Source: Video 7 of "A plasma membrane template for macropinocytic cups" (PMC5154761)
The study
The authors use live 3D imaging to ask how Dictyostelium amoebae organise actin at the plasma membrane during macropinocytosis (uptake of fluid into large vesicles), and how this relates to other actin structures and to signalling molecules.

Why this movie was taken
It is part of the basic description of large F-actin structures in growing cells. A single living vegetative cell of the axenic laboratory strain Ax2 (which lacks the RasGAP NF1) expresses the F-actin reporter LimEΔcoil, shown in greyscale (brighter means more F-actin). No treatment is described. Imaging is by lattice light sheet microscopy, deconvolved. Each frame shows maximum intensity projections of the same cell from three perpendicular angles, labelled in the first frame: front (upper left), top (lower left) and side (right). The printed clock is min:sec, 00:00 to 02:48 over 101 frames, about 1.7 s apart. No scale bar. Image jitter comes from a technical problem with the microscope's Z-drive.

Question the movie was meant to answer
Where do large F-actin structures arise in the cell, how do they change over time, and does the cell's shape change with them?

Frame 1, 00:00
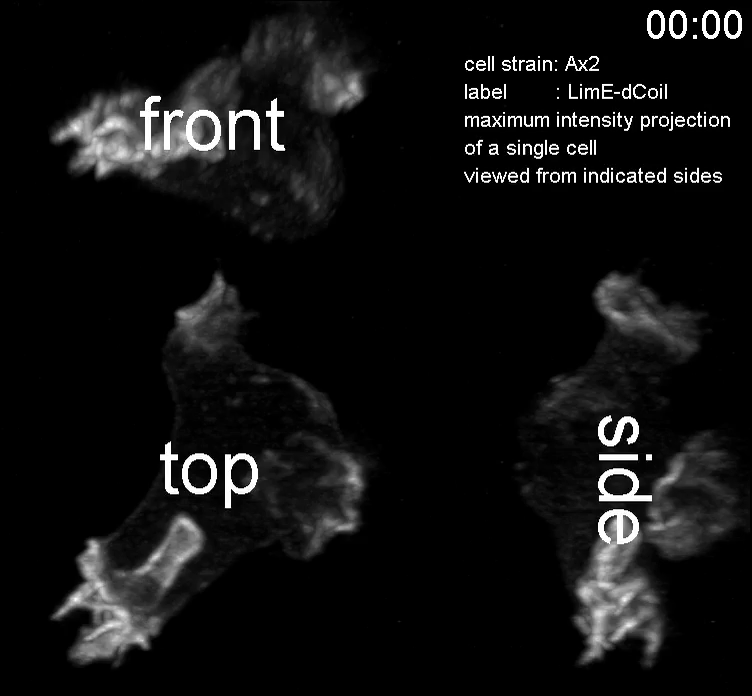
This Dictyostelium amoeba feeds by drinking: its cortex polymerises actin into sheet-like ruffles that rise around a patch of membrane, forming a cup that closes and pinches off fluid as a macropinosome. Other work ties these cups to membrane domains of active Ras and PIP3, with Arp2/3-driven actin assembly at their rims. Ax2 lacks the RasGAP NF1, so Ras activity is less restrained and cups are unusually large. LimEΔcoil binds F-actin, so this movie shows where filaments accumulate, but not Ras, PIP3 or membrane itself. It asks where the large actin structures arise, how they evolve, and whether cell shape follows them.

At the start the cell already has several actin-rich regions at once, and it is drawn out toward them. One arm ends in a dense cluster of ruffles and spikes, and a flank carries a folded, cup-like ruffle. The opposite, narrower arm is capped by another ruffle. The intervening cortex has only a thin actin coat. Behind the spiky end, F-actin outlines a long, blunt-ended pocket, probably a deep, narrow macropinocytic cup reaching into the cell; because these are projections, one frame cannot show whether it is still open or instead lies along the surface.

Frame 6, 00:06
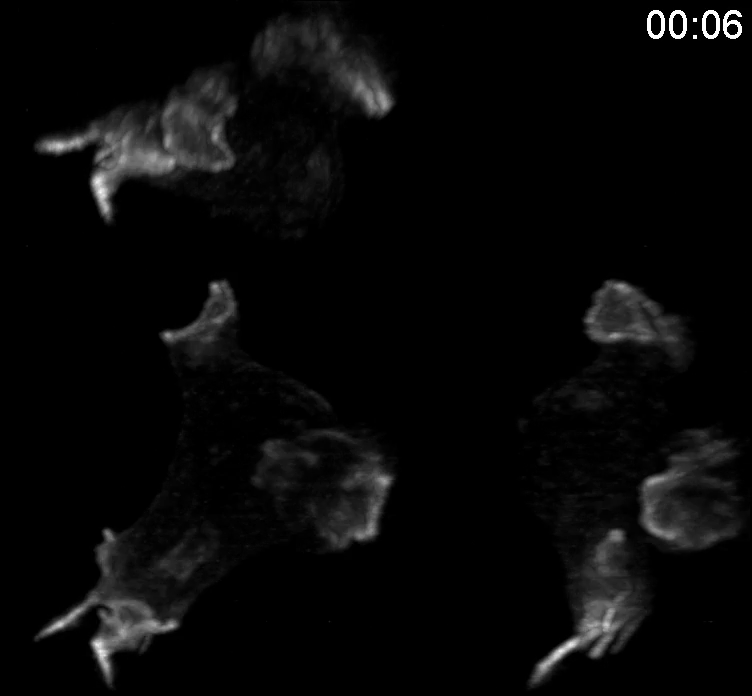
The cell is dismantling actin at one site while building it at others. The blunt pocket behind the spiky end loses most of its F-actin in place within about 6 s, far more than the slight overall dimming would explain. Its filaments are probably being depolymerised faster than they are replaced. Macropinosomes are known to shed their actin coat soon after sealing, so the pocket may have closed, but a collapsing cup would fade too and LimEΔcoil cannot show the membrane.

At the same end, the crowded ruffles thin out while a few spikes lengthen, probably as branched sheets give way to bundled filaments.

The flank ruffle instead pushes outward, and its F-actin gathers into a rounded, bright-edged lip, as expected of an expanding cup. On the narrow arm, F-actin concentrates into a rim around a dimmer, concave face, suggesting a shallow cup. The main cell body hardly changes shape, so these structures remodel locally and faster than the cell does.

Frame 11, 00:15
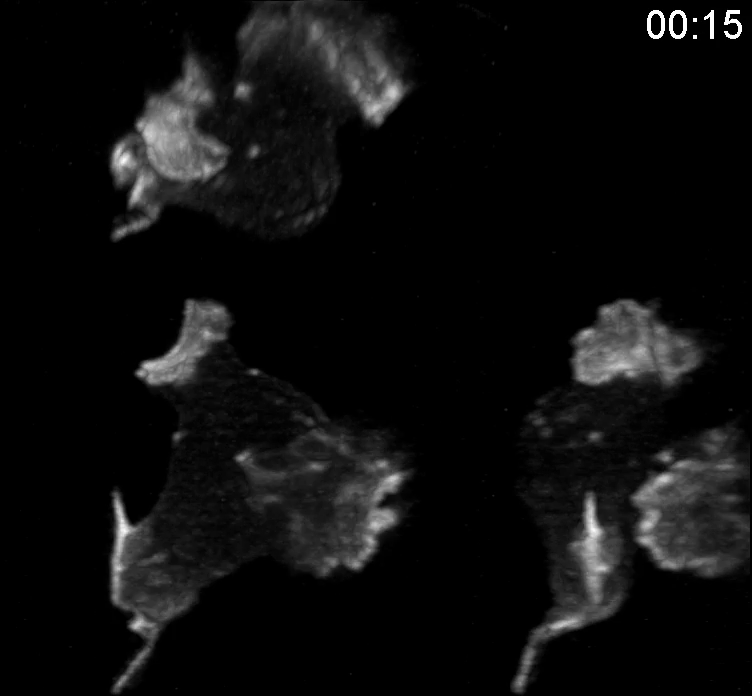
The cell keeps feeding its flank ruffle with new actin while the spiky end winds down. The flank structure spreads outward, and its smooth lip breaks into separate bright lobes, probably because assembly is now advancing unevenly along the rim. It shows no sign of closing.

On the narrow arm, F-actin spreads across the face that was dimmer inside its rim, beyond the slight overall brightening. Filaments now cover a broader, denser patch. This weakens my shallow-cup reading: the cap could equally be a curved sheet, or a cup with actin along its base.

At the spiky end, the last ruffles recede and the old pocket's actin is gone. One long spike swings about its base and folds back along the arm within about 4 s, without an obvious loss of length. It is therefore probably a stiff bundle pivoting on a pliable cortex. Small actin puncta also appear on the body, possibly endocytic or adhesion sites.

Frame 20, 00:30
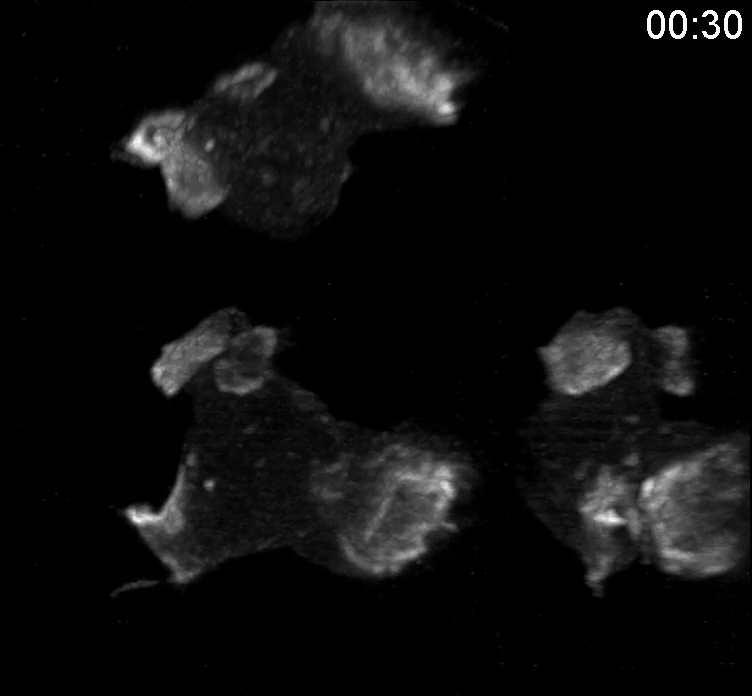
The cell reorganises the flank ruffle into a more convincing cup. Its separate lobes merge into a continuous F-actin rim around a dimmer interior, while the folds nearer the body fade. Assembly is therefore probably concentrating along the lip as the cup pushes outward, carrying the flank with it. The mouth does not visibly narrow.

On the narrow arm, the actin cap splits in two. An existing seam widens into thinly coated cortex, leaving a dense patch and a smaller ring with a dim centre, probably a small cup. Underlying signalling patches divide in other studies of these cells, which could explain this, but they are unlabelled here.

The spiky end revives, so my "winding down" was only a lull. After about 00:22 the folded-back spike shortens and swings outward, while F-actin builds at its base into a bright crest, probably a new ruffle. The trailing spike shrinks and fades.

Most body puncta vanish within seconds, favouring brief endocytic actin bursts over stable adhesions.

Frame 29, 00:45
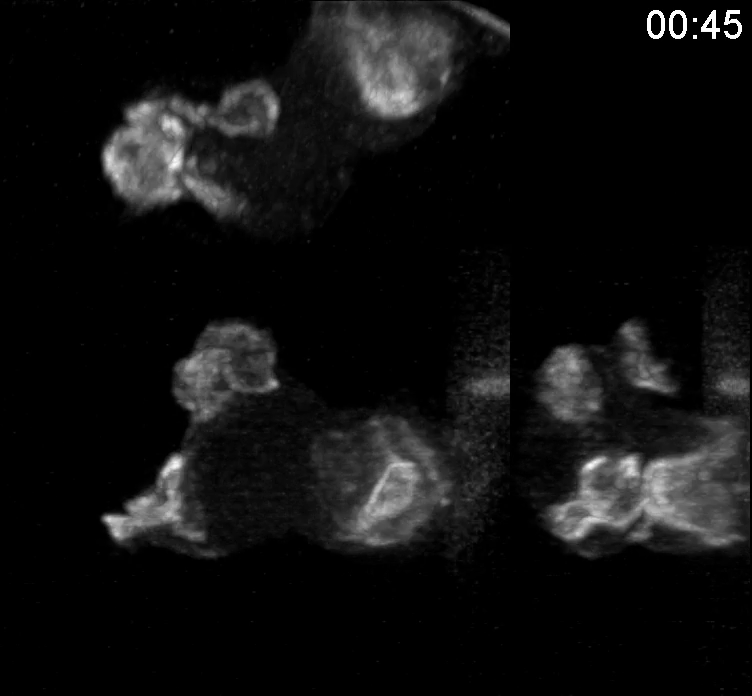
The spiky end converts its revived crest into new cup-like ruffles. By 00:40 the crest's F-actin forms a ring around a dim centre. By 00:45 the rim is broader and has buckled into adjoining loops, so Arp2/3-type sheet growth has probably replaced bundled spikes here. The trailing spike and the pointed lobe beneath it are gone, so local cell shape follows the actin.

The flank structure rounds from a ragged fringe into a bowl, and F-actin picks out a smaller closed loop inside a fainter outer wall. The mouth may be starting to narrow, but the loop could be an inner fold or the cup's base; Z-drive faults before 00:40 blur the sequence.

On the narrow arm, the small ring opens into a rounder cup with a dim centre, strengthening that reading. The dense patch shrinks and retracts its point, and shows as a thin strip from the front, favouring a sheet.

A bright body punctum lasts about 10 s and then vanishes, as expected of an endocytic actin burst.

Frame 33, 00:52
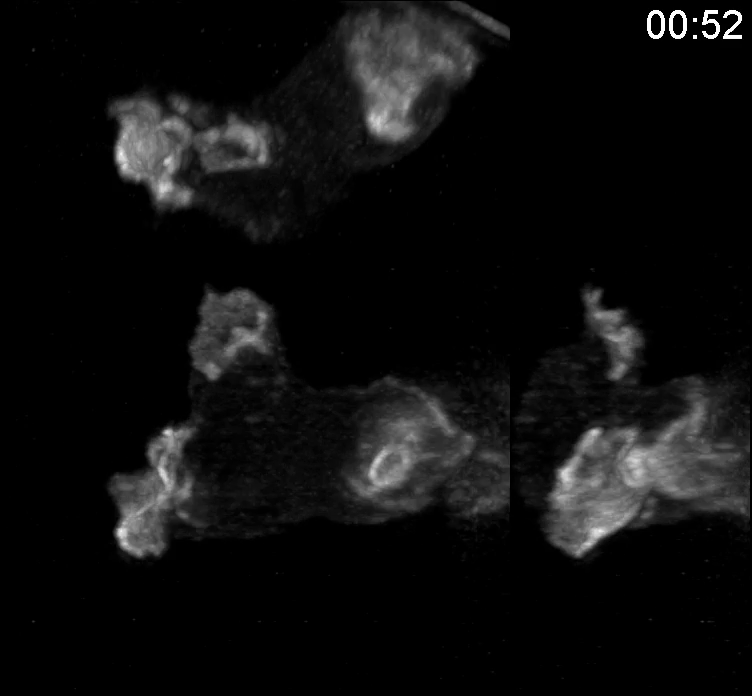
The flank cup is reshaping at its inner end. Its F-actin loop shrinks to roughly half its length within about 7 s and stays brightly outlined. The front and side views place this loop at the tapered end facing the cell body, so my earlier "mouth narrowing" reading is weaker. The cup's base is probably constricting, perhaps ahead of sealing, although no separate macropinosome is visible. A dark rounded area also opens beside the base after 00:49; this could be a fluid vesicle or simply wall that has lost its actin.

On the narrow arm, the dense patch fades in place and is essentially gone by 00:51, which fits net depolymerisation without uptake. Its sister cup persists but flattens and crumples into a folded sheet. Survival is therefore decided locally, even between structures that split from one patch.

At the formerly spiky end, the adjoining loops give way to one broad, bright-edged sheet, probably because the ruffles merge and unfold as their rim keeps assembling actin.

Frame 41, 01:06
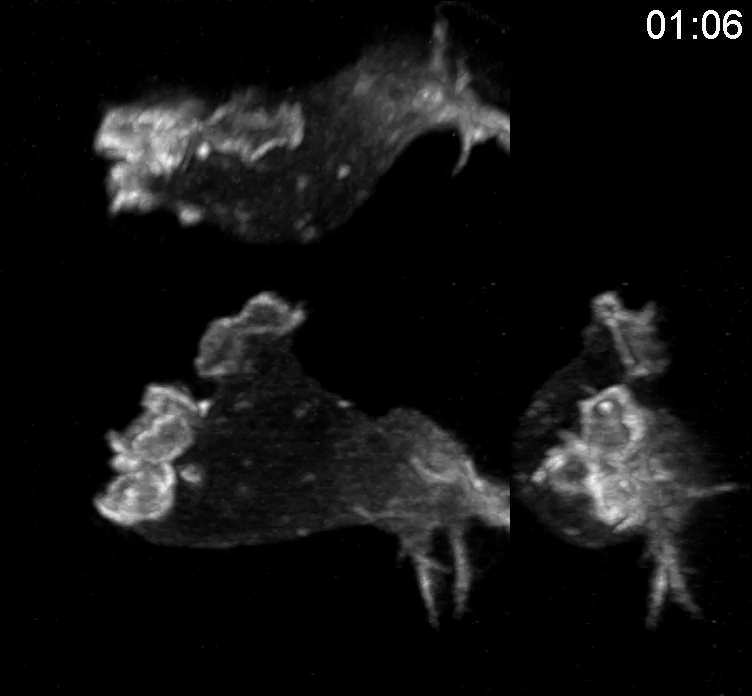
The cell abandons its flank cup while strengthening feeding sites elsewhere. The inner loop widens and dims by 00:57, and by 01:06 only a few folds remain of the bowl. No closed macropinosome appears, which weakens my "constricting base" reading: the cup probably collapsed as actin turnover outpaced assembly, though sealing followed by uncoating remains possible because the membrane is unlabelled. The flank then tapers, and long, stiff actin spikes stand out by 01:04. They are probably bundled filopodia or retraction fibres exposed as the cup receded; since this end is cut off by the edge of the imaged volume, their start is uncertain.

At the formerly spiky end, the broad sheet partitions into adjoining cups with F-actin rims around dimmer interiors, clearest by 01:04. On the narrow arm, the "crumpled" sheet did not collapse: it broadens into two connected, rimmed lobes, probably by renewed edge assembly. Small body puncta also return, consistent with resumed endocytic bursts.

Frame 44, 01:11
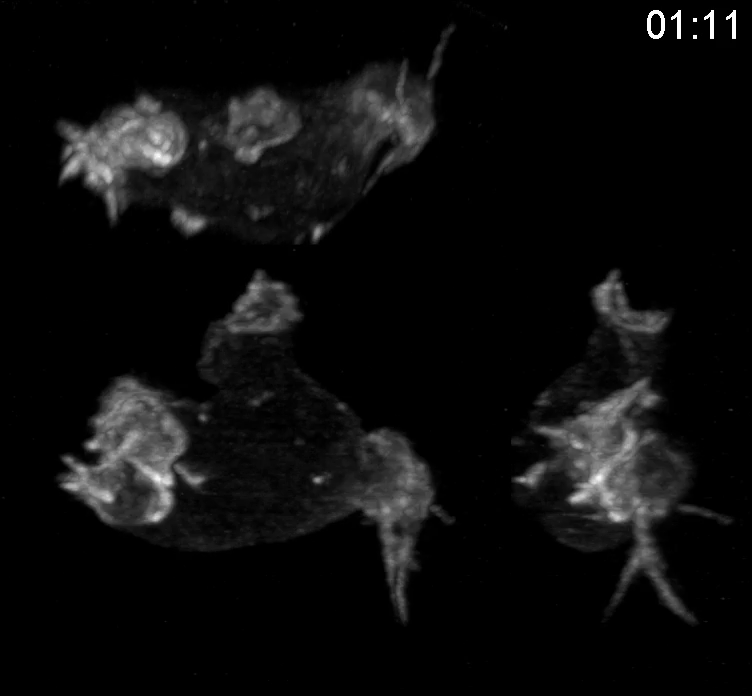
The cell withdraws its failed flank while both remaining feeding sites reorganise and a third begins. The drawn-out flank re-enters the imaged volume within about 2 s and rounds into an actin-coated knob by 01:09. Such fast retraction fits myosin II contracting the cortex as at a cell rear, though myosin is unlabelled. Its long spikes keep roughly their length, shift with the knob and splay into a fork, so they behave as stiff bundles rooted in the cortex, which weakens the idea of retraction fibres anchored at their tips.

On the narrow arm, the lobe nearer the body loses most of its F-actin, mainly by 01:09, while its partner rounds into a ring that is concave from the side, supporting a true cup. Actin survival is again decided locally.

At the formerly spiky end, the adjoining cups rearrange into two broader compartments sharing a bright wall. Spikes reappear along their outer edge by 01:09 as this end pushes outward, so ruffles and probable bundled filopodia can coexist on one rim.

Beside that cluster, on the otherwise actin-poor lower face of the body, a small F-actin tuft grows. Front and side views place it well below the cups, so it is probably a separate assembly site.

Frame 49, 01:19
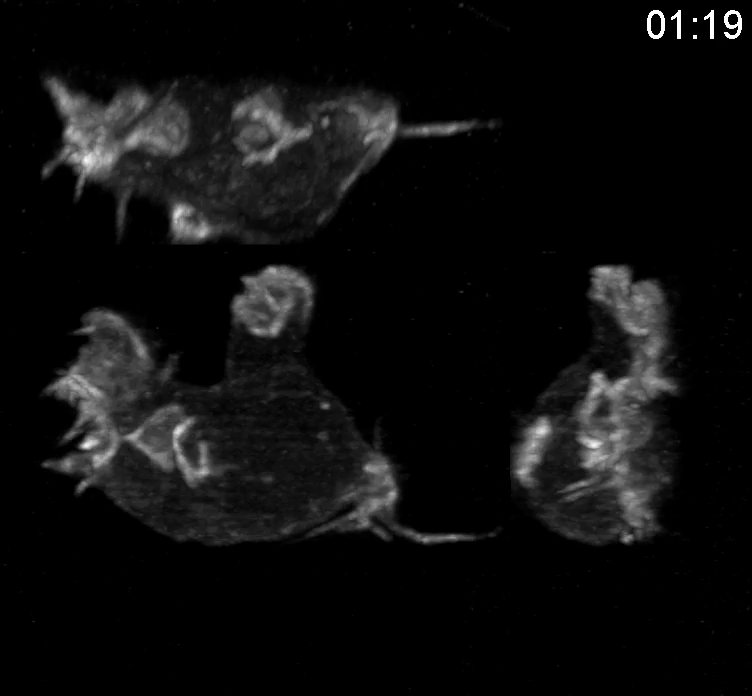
The cell loses one feeding compartment at the formerly spiky end while a new actin structure grows on its lower face. From 01:14, thinly coated cortex separates the outer sheet from its neighbour. The sheet spreads with a bright rim, while the lower compartment's F-actin shrinks to a small loop and then a faint circle by 01:18. This could be a macropinosome shedding its actin coat, but collapse is equally possible without a membrane marker.

The small tuft grows into an open, elongated ring. Front and side views place it on the lowest part of the body, where it lengthens about threefold in the side view between 01:11 and 01:19 and reaches the bottom of the imaged volume. It is therefore probably a new cup or actin patch assembling on the face turned toward the substrate, outside the existing cluster.

On the arm, the cup's concave profile folds into two rounded lobes with inner ridges, perhaps its lips curling inward; closure is not evident. The almost bare lobe beside it is resorbed by 01:16.

The flank knob flattens almost into the body, consistent with continued cortical contraction. One long spike swings sideways, keeping its length, while another shortens, so the probable bundles are dismantled individually.

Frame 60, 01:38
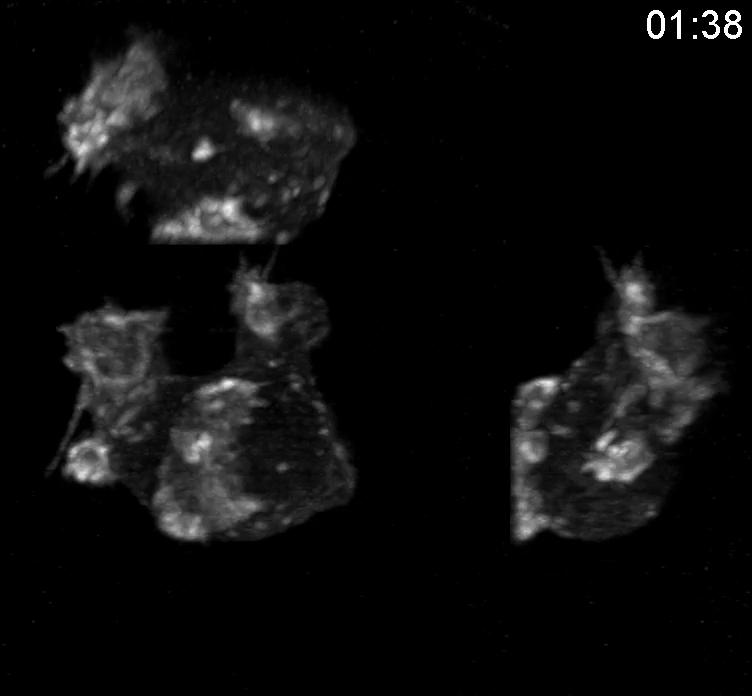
The cell gives its best evidence so far of swallowing a macropinosome while F-actin spreads across its lower face. On the narrow arm, the cup's base bulges toward the body by 01:23. By 01:26 a small F-actin ring lies separate from the cup, and it fades in place by about 01:35. This fits a vesicle pinching off at the base and shedding its coat. Such basal closure, with the parent cup persisting, is known in these cells (PMC7614961), but no membrane marker confirms sealing here. The parent cup keeps a bright rim until 01:31, then loses actin from one half, which becomes a thinly coated bulge.

On the lower face, the elongated ring breaks up. Patches spread in opposite directions from a smaller oval ring, joining by 01:38 into a patchy basal band about 2.5 times as long as at 01:19. The flat bottom widens with this band, so assembly is probably propagating through cortex pressed on the substrate. The oval looks hollow from both top and side, so it may be a small cup or vesicle at the base. At 01:38 a separate bright focus lights up above it, deep within the body.

At the formerly spiky end, the sheet curls into a rimmed cup by 01:30, and a separate small ring is clear by 01:38. The flank loses its spikes and rounds off, while body puncta multiply, probably endocytic bursts.

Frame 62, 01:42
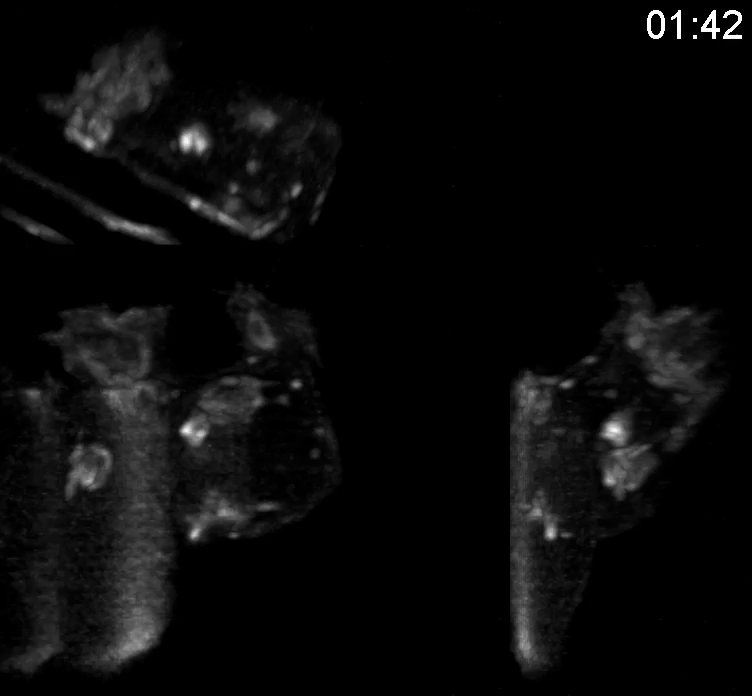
The cell keeps a dense F-actin cluster assembled near its middle, but most of its other apparent changes cannot be trusted. Z-drive faults repeat structures at 01:40 and smear planes by 01:42, so the doubled cup and tall columns are not new actin, and changes in the basal band cannot be judged at 01:42.

The central focus that lit up above the basal ring at 01:38 brightens and becomes compact and lobed. Because it lies inside the cell outline in all three views, it is probably an internal vesicle with an actin coat, though a deep surface fold is possible. It stands at mid-height, well above the spreading basal actin, so the two overlap only in the view from above. Whether it came from a vesicle that left the base, or is fresh actin on an older vesicle, is not shown.

At the formerly spiky end, the small ring loosens into an open C with a protruding tail, which favours a small cup over a sealed macropinosome. The narrow arm's cup is only partly resolved through the fault; its F-actin appears dimmer, but neither withdrawal nor loss of its spikes can be inferred.

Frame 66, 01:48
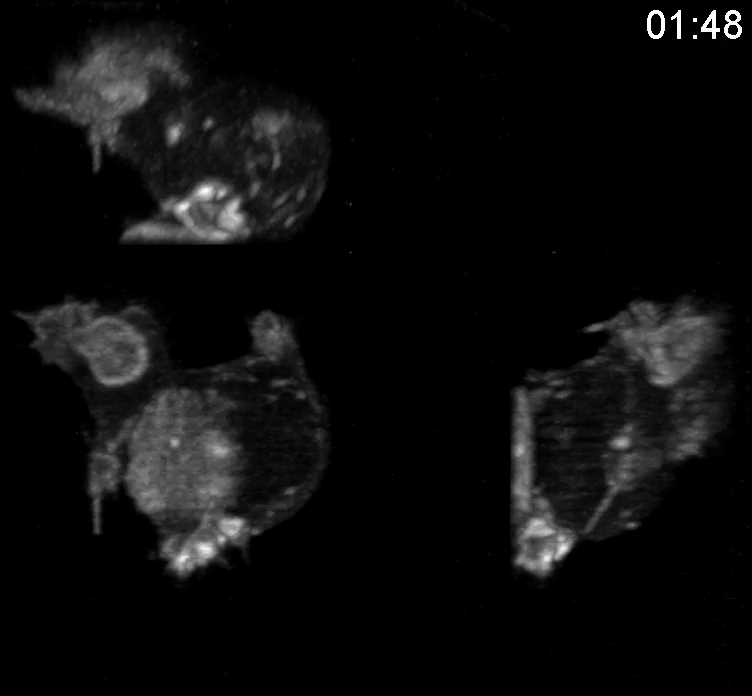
The cell fills its patchy basal band into a continuous actin disc while a strong new feeding site rises beside it. At 01:43 the lower face carries a diffuse band; by 01:48 this is a rounded, evenly filled disc with a clear edge, and it has advanced mainly away from the main body. It continues the structure that began as a small tuft on this face, so basal actin assembly is probably spreading along the substrate, although the disc lies at the edge of the imaged volume.

On the adjoining lower body, spiky ruffles grow into the brightest structure in the cell. Front and side views show F-actin around a dimmer centre, probably a new cup.

By 01:45 the central cluster separates into several bright spots, and by 01:48 only small remnants remain. This fits an internal vesicle shedding its coat in pieces, although breakup of a deep fold is still possible.

At the formerly spiky end, the rim completes a smooth ring and spiked ruffles extend beside it. The cup may be approaching closure, but a ring seen face-on cannot show sealing. The neighbouring small C shrinks and fades as its tail straightens into a thin spike, probably a bundle outlasting a failing cup. The narrow arm keeps its points until 01:45, then rounds into a short knob.

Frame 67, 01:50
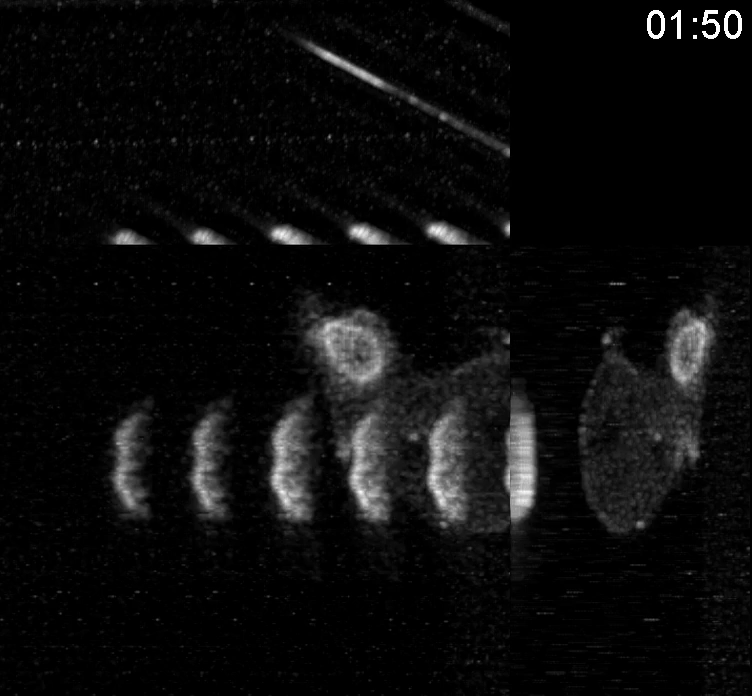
The cell's feeding state cannot be followed across this step, because the Z-drive failed and the same few planes were recorded over and over. The row of identical crescents is therefore probably one piece of the broad actin disc repeated, not a set of new ruffles, and the missing lower-body cup was probably never scanned, so its loss cannot be inferred.

What survives is useful. At the formerly spiky end, the F-actin ring persists as a bright wall around a dimmer centre. With fewer planes overlaid, this looks like a section through a hollow structure, which supports a cup or vesicle over a flat disc, although it still cannot show whether the mouth has sealed. The main body remains mostly actin-poor inside, with a thin coat and isolated puncta, consistent with actin assembly being concentrated at discrete surface sites.

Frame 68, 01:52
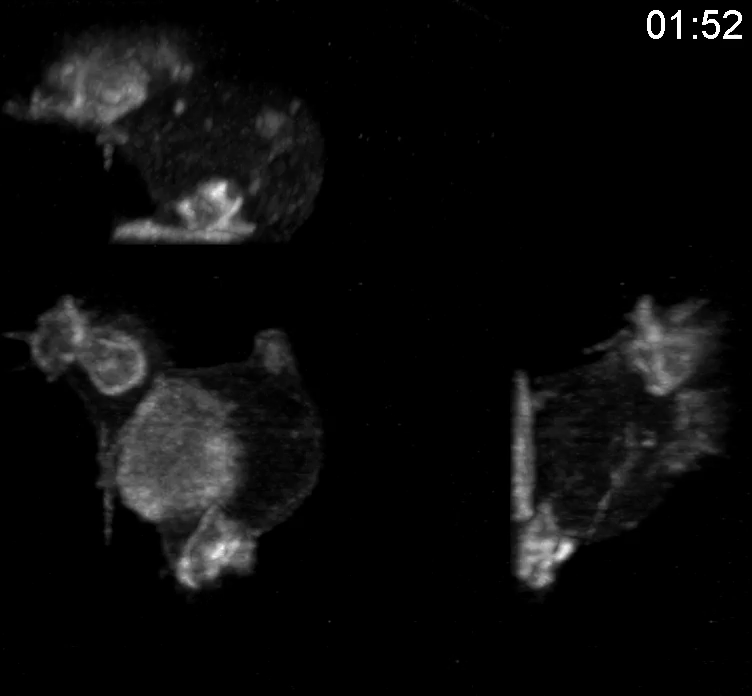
The cell has kept its feeding sites through the scanning fault. With the volume intact again, the lower-body cup is still its brightest structure, which confirms that its absence at 01:50 was a missed scan. F-actin now forms steep, bright walls around a dimmer centre beside the broad disc, so this cup is still being supplied with filaments.

The disc is a thin, flat F-actin layer in both the top and side views, with actin-poor cell interior behind it, and it extends past the adjoining body. This favours a flattened foot pressed against the substrate, perhaps with a basal actin wave like those known in Dictyostelium, although it still coincides with the volume edge.

At the formerly spiky end, the ring persists with curved inner ridges, probably folds or the cup's base, beside a second rimmed loop bearing a spike. Neither shows clear sealing. The narrow arm remains a short, weakly coated knob, consistent with feeding there having lapsed.

